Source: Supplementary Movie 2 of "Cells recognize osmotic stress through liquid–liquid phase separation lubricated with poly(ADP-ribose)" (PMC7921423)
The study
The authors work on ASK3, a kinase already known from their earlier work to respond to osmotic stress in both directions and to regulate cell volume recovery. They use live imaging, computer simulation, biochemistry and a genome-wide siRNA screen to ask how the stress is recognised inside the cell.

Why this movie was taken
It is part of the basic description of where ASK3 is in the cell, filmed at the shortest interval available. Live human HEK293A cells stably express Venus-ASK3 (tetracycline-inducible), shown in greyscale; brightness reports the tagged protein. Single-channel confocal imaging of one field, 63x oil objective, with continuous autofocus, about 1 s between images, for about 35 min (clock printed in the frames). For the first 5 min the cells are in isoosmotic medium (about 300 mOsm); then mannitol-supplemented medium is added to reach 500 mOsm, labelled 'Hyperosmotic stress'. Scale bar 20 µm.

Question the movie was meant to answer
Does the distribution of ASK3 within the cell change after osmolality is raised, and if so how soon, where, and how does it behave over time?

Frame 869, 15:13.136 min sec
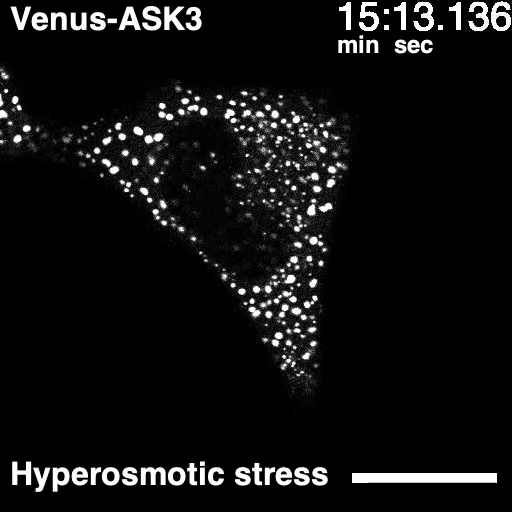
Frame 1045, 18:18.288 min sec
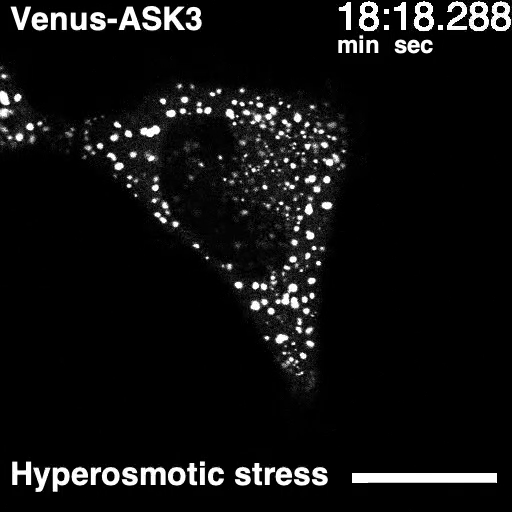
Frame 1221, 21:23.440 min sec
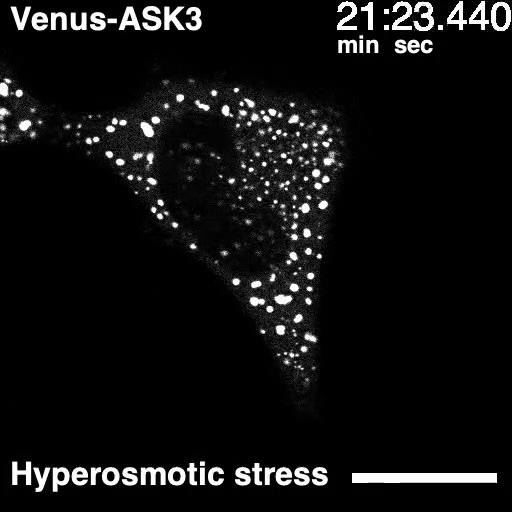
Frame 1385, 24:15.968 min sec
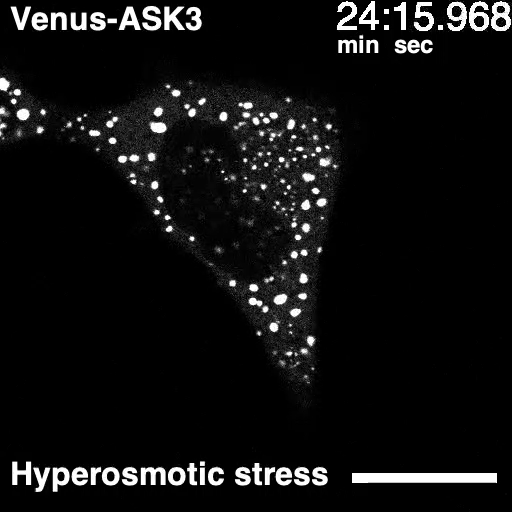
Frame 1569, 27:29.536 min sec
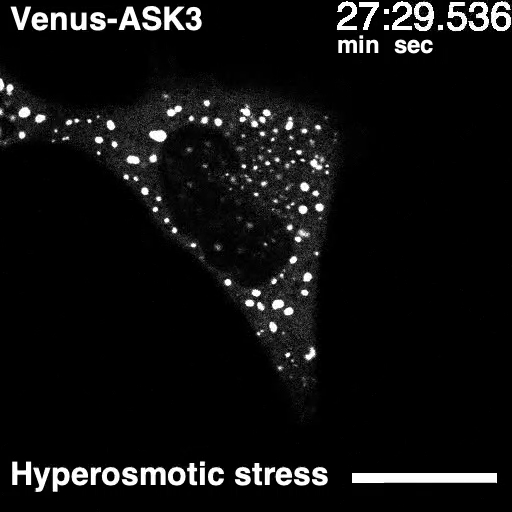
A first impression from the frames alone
Dispersed ASK3 pool recovers while the medium stays hyperosmotic. Seen: the haze between clusters is darkest around frames 657-869. It is visibly brighter by 1221 and brighter still by 1825-1997, about double in the side extension by my notes, while bright clusters become few and the nucleus stays dark. Established: in a simple phase-separating system, merging or transfer between droplets does not itself raise the dilute phase, whose level reports the saturation concentration. Inference: the saturation concentration is rising, either because crowding is relieved (ion uptake, volume adjustment) or because ASK3 or a partner is modified over minutes. That would make condensation an adapting response rather than a fixed readout of external osmolality. The background does not mention adaptation.

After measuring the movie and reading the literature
Clustered kinase redissolves while osmotic stress continues
Osmotic shock drives the kinase ASK3 into droplets within seconds, but over the next half hour part of it returns to the surrounding cell fluid although the medium stays concentrated, which the authors already charted as falling droplet numbers and linked to the time range of cell volume recovery.

ASK3 is a kinase that gathers into liquid droplets within seconds when concentrated medium shrinks the cell. The first reader noticed that the dim protein between droplets brightens later, although the medium is unchanged. The cause cannot be tested here: there is no volume marker, crowding sensor, z-stack or drug, and cell outlines do not re-expand in either movie.

The observation itself is real in Movie 2. In the fully visible cell the haze rises in 19 of 23 tiles, about twofold, and its share of local brightness rises in 21 of 24, which uniform thickening or refocusing would not give. The visible part of the neighbour also brightens. Background stays at zero, while droplet signal falls by more than half and total signal only modestly. Most tracked droplets, about two thirds, lose intensity, but only one of 80 ending tracks was a clear isolated fade, so fusion may account for much of the falling number. Recovery is partial: the tail regains roughly half of its pre-stress level. The side extension, the reader's clearest place, ends above its pre-stress level and is partly a shape effect.

Movie 4, another cell with another tag, agrees only in part. Droplets fade there too, and the haze share rises in 12 of 20 tiles, but absolute haze rises in only 5 or 6 of 20, mainly in the thick cytoplasm above the nucleus. ANKRD52 droplets fade about 2.5 min before ASK3 droplets, too little in one cell to build on.

The best reading is slow partial dissolution because the threshold for condensation rises. Eased crowding through volume recovery is the simplest cause and fits the paper's dose series, where droplets vanish at 400 mOsm, dwindle at 500 and persist at 600-700. Recovery in height, or modification of ASK3 or its partners, remains untested. New synthesis is unlikely, as total signal falls and ASK3 turns over slowly.

This is not a new phenomenon. The source paper says droplet number gradually falls over several dozen minutes of stress, in the time range of volume recovery, and Supplementary Fig. 1 plots it for 16 cells at 500 mOsm, repeats it with sodium chloride, and shows the signal becoming diffuse. The idea of an adapting response is thus already the authors' implication; only the haze measurement is absent from what I read. WNK1 droplets have since been placed in a similar loop. I score the finding as confirmed in Movie 2, ordinary, and already reported in substance.

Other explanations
(a) Modification of ASK3 or a partner (dephosphorylation, PAR, PP6) raising its solubility: untested; for, ANKRD52 droplets in Movie 4 fade somewhat earlier than ASK3 (signal halves at 23.5-24.3 versus 26.0-26.8 min); against, a gap of about 2.5 min in one cell with two fluorophores is weak. About 0.25, possibly together with volume recovery.
(b) Thickening or focus change: for, the extension exceeds its pre-stress level, and Movie 4 absolute haze is mostly flat; against, the haze share of local brightness rises in 21 of 24 Movie 2 tiles and 12 of 20 Movie 4 tiles. Contributes locally; sole cause 0.07.
(c) New synthesis: total signal falls, and in a later paper 1 h cycloheximide did not lower ASK3, so turnover is slow; sole cause 0.03.
(d) Blur, masking, display offset, bleaching: background constant, blur and bleaching act against the rise; 0.03. Bleaching and signal loss probably hide some rise in Movie 4 (inference).
(e) Fusion or ripening alone: explains falling count, not falling condensed signal with rising haze.

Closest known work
PMC7921423 (opened) is nearest: same cells, same stress, same droplet loss under maintained stress, tied to volume recovery; what is left is only the measured level of the dispersed pool. PMC10024530 (opened, commentary on the WNK1 Cell paper): WNK1 condensates sense crowding and drive volume recovery; different protein. PMC9699283 (the original) could not be opened. PMC7948973 (opened by keyword, review): rapid reversible hyperosmotic condensation; no ASK3 time course found. PMC8100535 (opened by keyword): ASK3 puncta with DGK-eta, fixed cells at 30 min, no time course. PMC12446641 (opened by keyword): ASK3 inactivation and volume increase; no haze measurement found. PMC6482933 (abstract only): apparent crowding falls during adaptation in E. coli.

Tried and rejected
Whole-cell masked median mixes nucleus and cytoplasm and exaggerates the rise (6.9 to 20.5). Automatic nuclear area as a volume proxy failed in Movie 2 and in some Movie 4 frames; Movie 4 frames that worked gave about 9.5k px before stress and 8.1-8.4k at 21-29 min, no clear re-expansion. An outline mask was contaminated by printed text, so a check outside and Movie 4 cone values were discarded and redone in a check. First tracking script returned nothing, redone as a check. The claim that Movie 4 repeats the haze rise cell-wide was tested and dropped. The large ANKRD52 lead suggested by a check shrank to about 2.5 min.

